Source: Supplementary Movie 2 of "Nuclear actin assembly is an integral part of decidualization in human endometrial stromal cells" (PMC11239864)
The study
The authors culture primary human endometrial stromal cells, isolated from hysterectomy tissue, and treat them with dibutyryl-cAMP (0.5 mM), a stimulus that makes them differentiate into decidual cells (decidualization). They ask what actin in the nucleus does during this process and whether it matters for it.

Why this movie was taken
It is part of the live-imaging description of cAMP-treated cells. The cells stably express nAC-GFP (nuclear actin chromobody-GFP, green), a live probe for nuclear actin; no other marker is shown. Single panel, LSM800 confocal microscope, 37 °C. Imaging began 57 h after cAMP was added, with one image every 10 min for 730 min (74 frames). No clock is printed in the frames. Scale bar 20 µm. No untreated control is shown in this file.

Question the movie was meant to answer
Does the pattern of the nuclear actin probe in the nucleus change over these hours of cAMP treatment, and if so how, when and in which cells?

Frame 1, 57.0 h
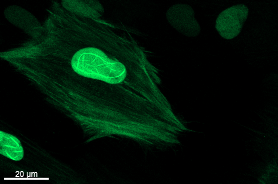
Endometrial stromal cells are the fibroblasts of the uterine lining. During decidualization, cAMP acts through PKA and a changed transcription programme to turn them from elongated, contractile cells into rounder, secretory decidual cells. Actin shuttles between cytoplasm and nucleus: importin-9 carries monomers in, with cofilin's once-accepted role as its partner now disputed (PMC12860355), and exportin-6 carries profilin-bound actin out. In most somatic nuclei it is largely monomeric or in short polymers, although other cell types form nuclear filaments transiently, for example during serum stimulation or after mitosis (PMC10885181). Nuclear polymerization can use up G-actin and so release MRTF to activate SRF, one reason it could matter for differentiation.

At 57 h of cAMP, two cells already hold assembled nuclear actin. In the central cell, a long filament or bundle curves just inside the nuclear outline, with finer, branching or crossing filaments within it; the partly visible nucleus at the lower-left edge also contains thick strands. Four other nuclei carry only diffuse probe, so the state varies between neighbours. Those nuclei are also dimmer, so low expression may hide filaments, or high chromobody levels may stabilize them. The central cell remains spread, with cytoplasmic stress fibres that the probe labels faintly, so it has not rounded up. The coming hours test whether the nuclear network persists, remodels or disassembles.

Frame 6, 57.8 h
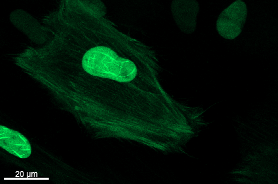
The central nucleus keeps its actin network for these 50 minutes but rearranges it. The long peripheral bundle becomes fainter and more broken along the upper and lower sides of the larger lobe, while the arc at the narrower end persists and fine strands near the constriction change course between frames. This suggests local turnover, perhaps by severing and regrowth, rather than wholesale disassembly. Fibroblast filaments induced by serum typically last only minutes, so this network is longer-lived. A tilting nucleus could also carry filaments out of the optical section, so the fading does not yet prove loss of polymer.

The cell is also migrating: its left tip retracts by several micrometres, the opposite end sends out fine protrusions, and the nucleus moves the same way. Cytoskeletal forces on the nucleus may therefore help reshape the network. The lower-left nucleus, now more fully in view, retains thick strands, while the dimmer neighbours remain diffuse, so no new nucleus has visibly begun assembly.

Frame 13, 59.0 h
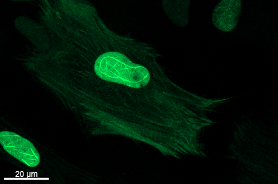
The central nucleus now reinforces its actin network. The bundle that had looked broken around the larger lobe is traceable again by 58.0 h, and by 59.0 h it forms a nearly continuous loop inside the nuclear edge, running through the constriction into the narrow lobe with finer struts across it. The earlier fading was therefore not lasting disassembly; filaments were probably re-extended or bundled, or returned to the optical section.

A probe-poor notch opens at the edge of the narrow lobe from about 58.0 h, where a vaguer dim patch was already present, and varies in shape, with a rounder dark area inside by 58.8 h. An envelope infolding, a nucleolus or something pressing on the advancing nucleus could exclude the probe, but without a marker I can't separate them. Meanwhile the cell's rear retracts, its front spreads, and a long stress fibre beside the nucleus fades as the nucleus advances about 6 µm.

The lower-left nucleus keeps its strands. The upper-right nucleus, previously diffuse, turns granular from about 58.8 h, possibly early clustering or short filaments, though persistence must confirm this.

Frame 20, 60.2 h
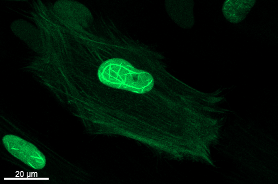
The central nucleus is still building its actin network. The loop persists, while the cross-struts in the larger lobe become thicker and brighter from about 59.3 h and meet at junctions along the lower side by 60.2 h. Strand contrast rises against the nuclear background, consistent with more polymer or tighter bundling, probably by crosslinkers, although a focus shift could contribute. The struts change while the loop largely holds its course, suggesting a stable frame with a more dynamic interior.

The edge notch shrinks after 59.3 h but the inner dark spot remains, so the two are probably separate. The spot keeps its place, within about 1 µm, while the nucleus advances about 3 µm, so the narrow lobe slides past it. A nucleolus should travel with its nucleus, so something outside, in the cell or on the substrate, more probably indents the nucleus here.

The upper-right nucleus now supports the assembly suspected earlier: its grains resolve into a mesh of short filaments that persists from about 59.7 h. The lower-left nucleus goes the other way, keeping only shorter strands near its ends, through partial disassembly or loss from the optical section. Neighbours are therefore not synchronized, and the dimmest nuclei remain diffuse.

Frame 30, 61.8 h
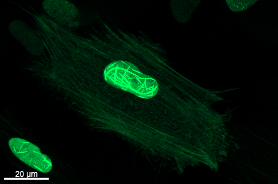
The central nucleus extends its actin network into the narrow lobe. A bundle spans that lobe's upper side by 60.5 h, short struts appear inside from about 60.7 h, and by 61.8 h they cross the lobe. In the larger lobe, strands thicken and converge along the lower side. Growth over about 90 minutes, while the nucleus keeps its two-lobed shape, favours continued polymerization and bundling, although a focus shift could add some strands. The "stable frame" I proposed now looks too simple, because parts of the loop are also rerouted and merge with struts.

The dark spot becomes fainter and now lies at the constriction rather than in the narrow lobe, because the nucleus moves on about 3 µm while the spot stays near the same place. This strengthens the case for an indentation from outside.

Meanwhile, the cell's thick lower-edge stress fibre spreads into a broader, more diffuse band of fine fibres without a clear loss of overall signal. PKA inhibits RhoA in many cells and could loosen such fibres, but nothing here shows their actin moving into the nucleus.

The lower-left nucleus develops a side indentation from about 61.3 h and shows scattered short strands again, so its earlier loss was not progressive disassembly. The upper-right nucleus stays textured as it shifts partly out of view.

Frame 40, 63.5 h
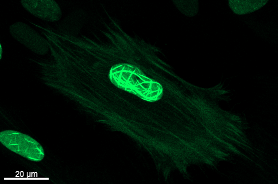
The central nucleus consolidates its actin network. From about 62.0 h, added strands cross the constriction and thicken, tying the two lobes together more fully. By 63.5 h, long curved bundles and cross-struts fill both, and the gaps between them look darker. This fits filaments drawing in diffuse actin and probe and then being bundled, although a sharper focal plane could contribute. The darkest gap, beside the constriction, is the stationary dark spot, so it is not evidence of depletion. The nuclear profile also shrinks by several per cent, mainly as the larger lobe narrows; tension from bundles, outside forces or a changed optical section could do this.

The lower-left nucleus behaves differently. Rods at its upper edge and tip persist for more than 90 minutes while interior ones rearrange, and they don't join into a mesh. Nucleation, elongation or crosslinking may be limiting there. Its indentation smooths out by 63.5 h, so it was reversible, perhaps caused by cytoskeletal pressure.

The upper-right nucleus comes further into view, dimmer and losing contrast until it is almost smoothly granular, so its mesh has largely dissolved or left the focal plane.

The central cell's front advances roughly 6 to 9 µm, several times farther than its nucleus. Many fine stress fibres remain, so nuclear assembly needs neither rounding nor wholesale stress-fibre loss.

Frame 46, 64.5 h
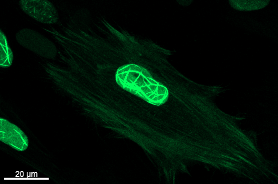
The lower-left nucleus now lengthens its actin polymer. Its separate short rods along the upper side and tip give way, from about 64.0 h, to one nearly continuous filament following the nuclear edge by 64.2 to 64.5 h, while a second strand lines the opposite edge. End-to-end annealing, elongation or bundling could do this, so the limit on assembly I proposed was temporary.

The upper-left nucleus, diffuse until now, becomes speckled from about 64.0 h and holds bright dots and short filaments by 64.3 to 64.5 h. This probably marks new nucleation, although a focus change could reveal existing filaments. A further nucleus enters at the left edge already crossed by thick bundles, so dense networks are not unique to the central cell. The dimmest neighbour stays diffuse.

The central nucleus keeps its network but coarsens it: fewer, straighter struts separate clearer gaps, consistent with filaments merging into bundles. It moves about 3 µm with the cell, whose front continues to extend.

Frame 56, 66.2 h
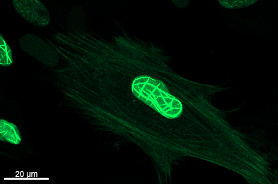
The central nucleus now maintains and rearranges its actin network more than it enlarges it. One long bundle keeps running from the larger lobe through the constriction, while the struts across it change. From about 65.3 h a strut crosses that bundle into the shoulder of the larger lobe, which held mostly diffuse probe, and by 66.2 h the struts form a more regular lattice. Crosslinked bundles with growing or sliding cross-struts would explain this; the nucleus turns only about 5° in the plane, though rolling could contribute.

The nucleus moves about 8 µm toward the cell front, at a fairly steady 4 to 5 µm per hour, with its lattice intact, so the network withstands transport. The dark spot stays near its old place as the nucleus passes: it lies near the far end of the larger lobe by 66.0 h and has all but gone by 66.2 h. Having crossed most of the nucleus's length, from the narrow lobe to this end, it was very probably an indentation made from outside. The rear shortens and the lower edge draws into concave arcs, suggesting contractile tension persists.

The lower-left nucleus turns angular and brighter by 66.2 h, with thick interior bundles, perhaps from compaction or further bundling. The upper-left nucleus keeps its short filaments, supporting real assembly there, and the upper-right nucleus again resolves short strands, so its earlier loss was not lasting. The dimmest neighbour stays diffuse.

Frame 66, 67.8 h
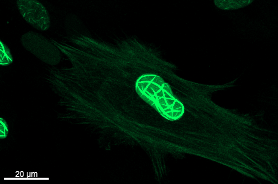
The central nucleus re-routes part of its actin lattice without dissolving it. The edge loop, the long connecting bundle and the two main cross-struts of the larger lobe persist, but from about 67.2 h oblique struts around the constriction meet in triangles. Bundles sliding or pivoting at crosslinked junctions, or cycles of shrinkage and regrowth, would explain this; the nucleus also turns about 7°, too little by itself to make new junctions, though rolling could contribute. The side of the constriction facing the cell's upper edge dents at the shoulder, where the end of one cross-strut hooks round from about 66.7 h and forms a small bright arc by 67.8 h, so the filaments may be following a reshaped envelope.

The cell largely stops carrying its nucleus forward (about 2 µm of net movement). From about 66.8 h a small actin-rich speck appears at the nucleus's rear edge, close to where the dark spot had been, and is left behind in the cytoplasm; it could be part of what indented the nucleus, but this is a guess. The front fans out, and the former rear, which I described as shortening, now sends spiky protrusions several micrometres outward. Remodelling therefore continues without much nuclear transport.

The upper-left nucleus now resolves more and longer curved filaments, probably by elongation, but no thick bundles. Both nuclei at the left edge keep thick strands although only partly visible, while the dimmest neighbour remains diffuse.

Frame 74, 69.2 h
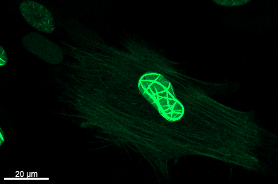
The central nucleus ends the recording with its actin network intact but still being re-routed. Its shoulder dent smooths out by about 68.5 h, as the small bright arc there disappears, so that infolding was reversible. The long curved bundle and its cross-struts still span the larger lobe, with wide gaps around them, while oblique struts cross the constriction and narrow lobe; the nucleus turns a further 7° or so, carrying the lattice with it. Over 12 h this network has far outlasted typical serum-induced filaments, probably through bundling and crosslinking, although the chromobody may add stability.

The cell meanwhile shortens from both ends: its front pulls back at least 9 µm, the opposite edge retreats about 4 to 5 µm, and the upper spike withdraws. Contraction or weakened adhesion could do this. Fine parallel stress fibres remain, so this is not clear decidual rounding.

The upper-left nucleus shows slightly shorter, more granular filaments by 69.2 h, through partial disassembly or focus, but stays far more textured than when it was diffuse. The dimmest neighbour never visibly assembles. Response differs between cells, and without an untreated control this movie can't attribute it to cAMP.

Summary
Actin shuttles through nuclear pores and can polymerize inside the nucleus; the chromobody reports polymer as strands above a diffuse background. At 57.0 h of cAMP, the central stromal cell already held a fine network with a curved peripheral bundle. The network rearranged, formed a nearly continuous loop by 59.0 h, thickened from about 59.3 h and filled both nuclear lobes with bundles by 63.5 h. It then coarsened into a lattice by 66.2 h and kept re-routing until 69.2 h, probably through bundling, crosslinking and local turnover.

Neighbours followed their own schedules. The lower-left nucleus lost, regained and joined strands; the upper-right one became granular from about 58.8 h, almost smoothed out by about 64 h and regained strands; the upper-left one formed short filaments from about 64.0 h. The dimmest stayed diffuse. Meanwhile, the central cell migrated and carried its nucleus about 30 µm in all, turning it by about 30°, then partly retracted, keeping stress fibres throughout without clear decidual rounding.

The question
Yes, the pattern changes, but differently in each cell. In the central nucleus, fine filaments (57.0 and 59.0 h) become dense, thick bundles (63.5 h), then a coarse, persistent lattice (66.2 and 69.2 h). The upper-left nucleus goes from diffuse to short filaments between about 64.0 and 66.2 h, and the upper-right from diffuse at 57.0 h to granular at 59.0 h, with later short strands. The dimmest neighbour does not change visibly.

The movie answers the descriptive question clearly for the central cell and partly for the others, which are dim or cut off. It misses the central cell's first onset, has few cells and lacks an untreated control, so it cannot attribute assembly to cAMP or show a role in decidualization. The study's companion movies fill part of this: two nuclei go from diffuse to networked in the same cAMP window, and after cAMP withdrawal one nucleus loses its thick bundles within about 4 h. Neither is an untreated control.

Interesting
First, bundles become fewer and thicker while gaps darken, as if filaments merge and draw in diffuse actin. I am fairly confident of the coarsening, less of its mechanism, because focus could contribute. Z-stacks, photobleaching recovery and depletion of crosslinkers such as α-actinin would test it.

Second, the densest networks occur in the brightest nuclei, and the dimmest stays diffuse. Probe level may promote or merely reveal filaments, but it is not a simple switch: in the companion movies, nuclei brighter than the two that assemble late here start out diffuse, and bundles vanish while probe remains. The central cell's cytoplasmic signal fades by about a quarter, but so does the filament-free dimmest nucleus, so bleaching suffices and actin transfer is not needed. Phalloidin staining of probe-free cells, and filament scoring against probe level, would test the association.

Third, a dark spot that first looks like a nucleolus stays near one place from about 58.8 to 66 h while the nucleus slides some 15 µm past it. It is probably an indentation from outside, and the lattice survives the passage. The network might brace the nucleus or simply follow its envelope. Z-stacks with a lamin marker, and measuring nuclear stiffness with nucleus-targeted, polymerization-deficient actin, would help.

